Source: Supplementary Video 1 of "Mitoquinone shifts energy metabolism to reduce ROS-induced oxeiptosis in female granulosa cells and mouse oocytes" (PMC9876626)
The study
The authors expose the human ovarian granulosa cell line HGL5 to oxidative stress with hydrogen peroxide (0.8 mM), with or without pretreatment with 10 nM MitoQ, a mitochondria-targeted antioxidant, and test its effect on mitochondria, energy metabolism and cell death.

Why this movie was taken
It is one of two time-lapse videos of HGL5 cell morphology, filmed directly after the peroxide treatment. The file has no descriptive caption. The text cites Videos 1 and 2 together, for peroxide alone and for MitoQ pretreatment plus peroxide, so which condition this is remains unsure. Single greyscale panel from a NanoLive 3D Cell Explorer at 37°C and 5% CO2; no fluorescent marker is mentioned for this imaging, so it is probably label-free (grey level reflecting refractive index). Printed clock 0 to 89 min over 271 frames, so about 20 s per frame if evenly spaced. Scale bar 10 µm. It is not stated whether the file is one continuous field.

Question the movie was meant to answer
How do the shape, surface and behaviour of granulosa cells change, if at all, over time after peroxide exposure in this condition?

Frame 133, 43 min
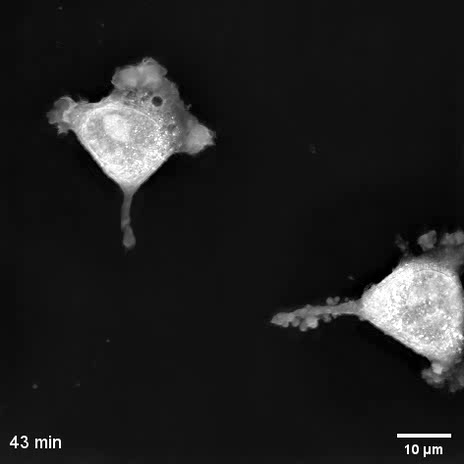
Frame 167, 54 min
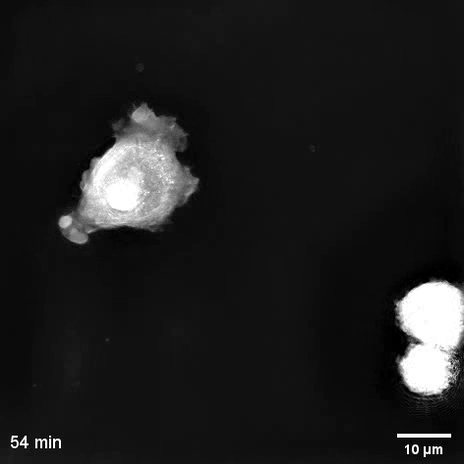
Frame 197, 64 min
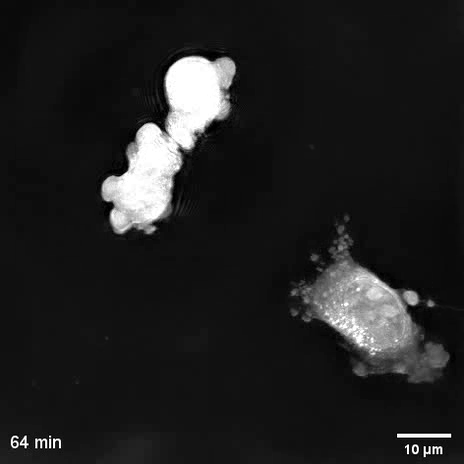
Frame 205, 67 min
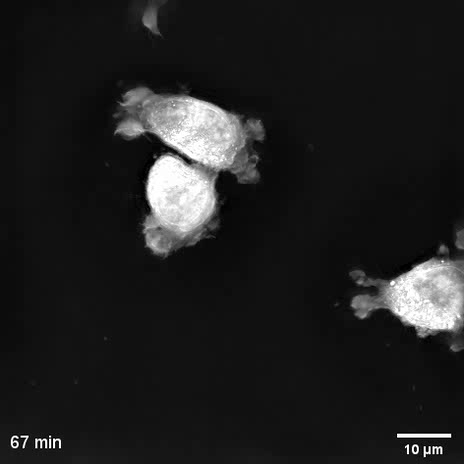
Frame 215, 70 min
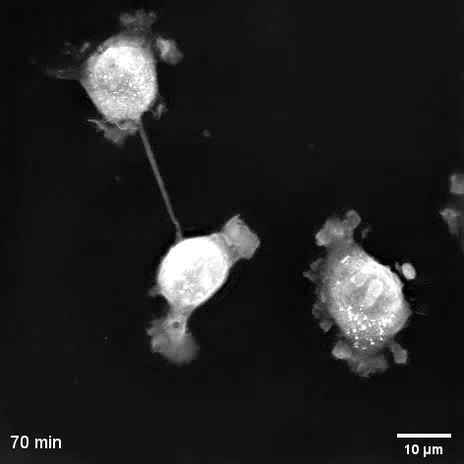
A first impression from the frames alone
Two HGL5 cells apparently complete division after peroxide, against the expectation of arrest or death. The edge cell loses its blebs, becomes a smooth sphere, then two touching round bodies. The upper cell is a smooth sphere at frames 178-193, two blebbing bodies across a narrow cleft at frame 197, and two spreading cells by frame 205. Later daughters have outlined nuclei and several nucleoli. In other cells 0.8 mM peroxide often blocks the cycle or kills, and the background mentions no division. Passage could reflect MitoQ protection, weak checkpoints in an E6/E7-immortalised line, rapid peroxide breakdown by catalase, or commitment to mitosis before exposure. The movie cannot choose between these.

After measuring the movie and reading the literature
Granulosa cell divisions are real and already reported
Two ovarian granulosa cells do divide after peroxide in this film, but the paper says so itself (they had been pretreated with MitoQ), and the film's printed clock looks several times too short for a normal cell division.

Three tests are missing and cannot be run from the files: a DNA marker for chromosome segregation, untreated and MitoQ-only movies for cause, and acquisition metadata for the clock.

What is seen is clear. A smooth-sphere test over all 271 frames fires in two runs only, and both end in a split, 2 of 2. The edge cell is a sphere at frames 151-160, a peanut at 161 and two bodies from 162, though the border clips it. The upper cell is a sphere at 178-193, elongates, pinches with polar blebbing at 196-197 and gives two nearly equal daughters. These respread to about 40 µm apart, joined by a thin bridge, with nuclei and nucleoli. Touching neighbours or fragmentation fit the upper cell poorly; a hidden neighbour is a small remaining doubt for the edge cell.

The interpretation is only partly right. The cells divide after peroxide, but not against the paper's expectation. Fig 3D puts these same cells in the ROS+MitoQ row, and the Results say such cells 'remained motile and underwent mitosis'. In the peroxide-alone movie four cells retract and balloon. The sphere test is empty there at two thresholds; at a third it marks one round, tethered cell that keeps its nucleus and never splits. The direction agrees with the authors, but two divisions in one field, against four cells in another with different starting shapes, cannot show that MitoQ was the cause. Weak checkpoints, peroxide breakdown and prior commitment stay open.

One issue remains that I did not find in the paper. By the printed clock, the round stage lasts 3.3 and 5.6 minutes. Published mitosis averages 45 minutes in seven lines, about 30 without the checkpoint in MCF10A, and HeLa furrowing has a half-time of 15 minutes. The sister cells also separate at about 10 µm per minute on this clock. So the clock is probably too fast. Against a precise correction, the two divisions imply different intervals, 2.9-6.0 and 1.7-3.5 minutes per frame; against the idea itself, two later figure panels agree with the printed clock, although a third differs by about 8 minutes. Methods give no interval. HGL5's own mitotic time was not found. If the clock is wrong, the divisions came hours after exposure.

Verdict: a real, ordinary division in two cells, stated and pictured in the source paper. What is left is a caution about the time axis of this one movie.

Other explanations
1. Two neighbouring cells that only touch: about 1% for the upper cell, isolated until it elongates and pinches; about 5% for the edge cell, where a neighbour could hide beyond the border, though a peanut stage is seen.
2. Apoptotic fragmentation: about 1-2%. Against: near-equal bodies, bridge, respreading, nuclei and movement afterwards.
3. Untreated or peroxide-alone field: about 3%. Against: Fig 3D label. An authors' labelling error cannot be tested.
4. Cells already committed to mitosis before peroxide: about 25%, not testable here. Easy if the printed clock holds (splits at about 53 and 64 min), less likely if hours had passed.
5. MitoQ specifically permitted division: cannot tell. PI+/AnnexinV+ cells fell from 61.3% to 14.9%, but cycling was not measured.
6. Printed clock right and mitosis unusually fast: about 25%. For it: two of three later figure panels agree with the printed clock to about a minute, and both movies print about 3 frames per min, though all may come from one setting. Against: durations in checks.

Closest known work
Nearest: PMC9876626 (source, opened): same cells, same field, division under MitoQ plus peroxide stated and pictured. What is left is only the frame-by-frame timing and the doubt about the clock.
PMC6922317 (opened): label-free holotomography of mouse embryonic stem cells through division, 2 volumes per min; same imaging and rounding-respreading, no peroxide.
PMC10649918 (opened, passages): H2O2 inhibits proliferation of mouse granulosa cells and alters cell-cycle genes; NMN partly rescues. Same idea, different protectant, population readouts.
PMC5077699 (opened): mitosis 45 min on average in seven lines; used for the clock.
PMC1853238 (opened): HeLa furrow half-time 15.3 min; used for the clock.
PMC9730121 (opened): daughters respread while joined by a bridge, as here.

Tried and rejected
Stage drift or repeated frames: rejected. Chromosome plate inside the spheres: unreadable, saturated. Beaded thread at 247-263 as midbody remnant: not proven, lineage not tracked without a break. Video 2 speed (0.13 against about 5 µm/min) as a clock control: rejected, those cells are retracting and dying. A single narrow frame interval (2.5-5 min in my first draft): dropped, because the two divisions give 2.9-6.0 and 1.7-3.5 min, only partly overlapping. Searches gave no closer paper on HGL5, peroxide and division.

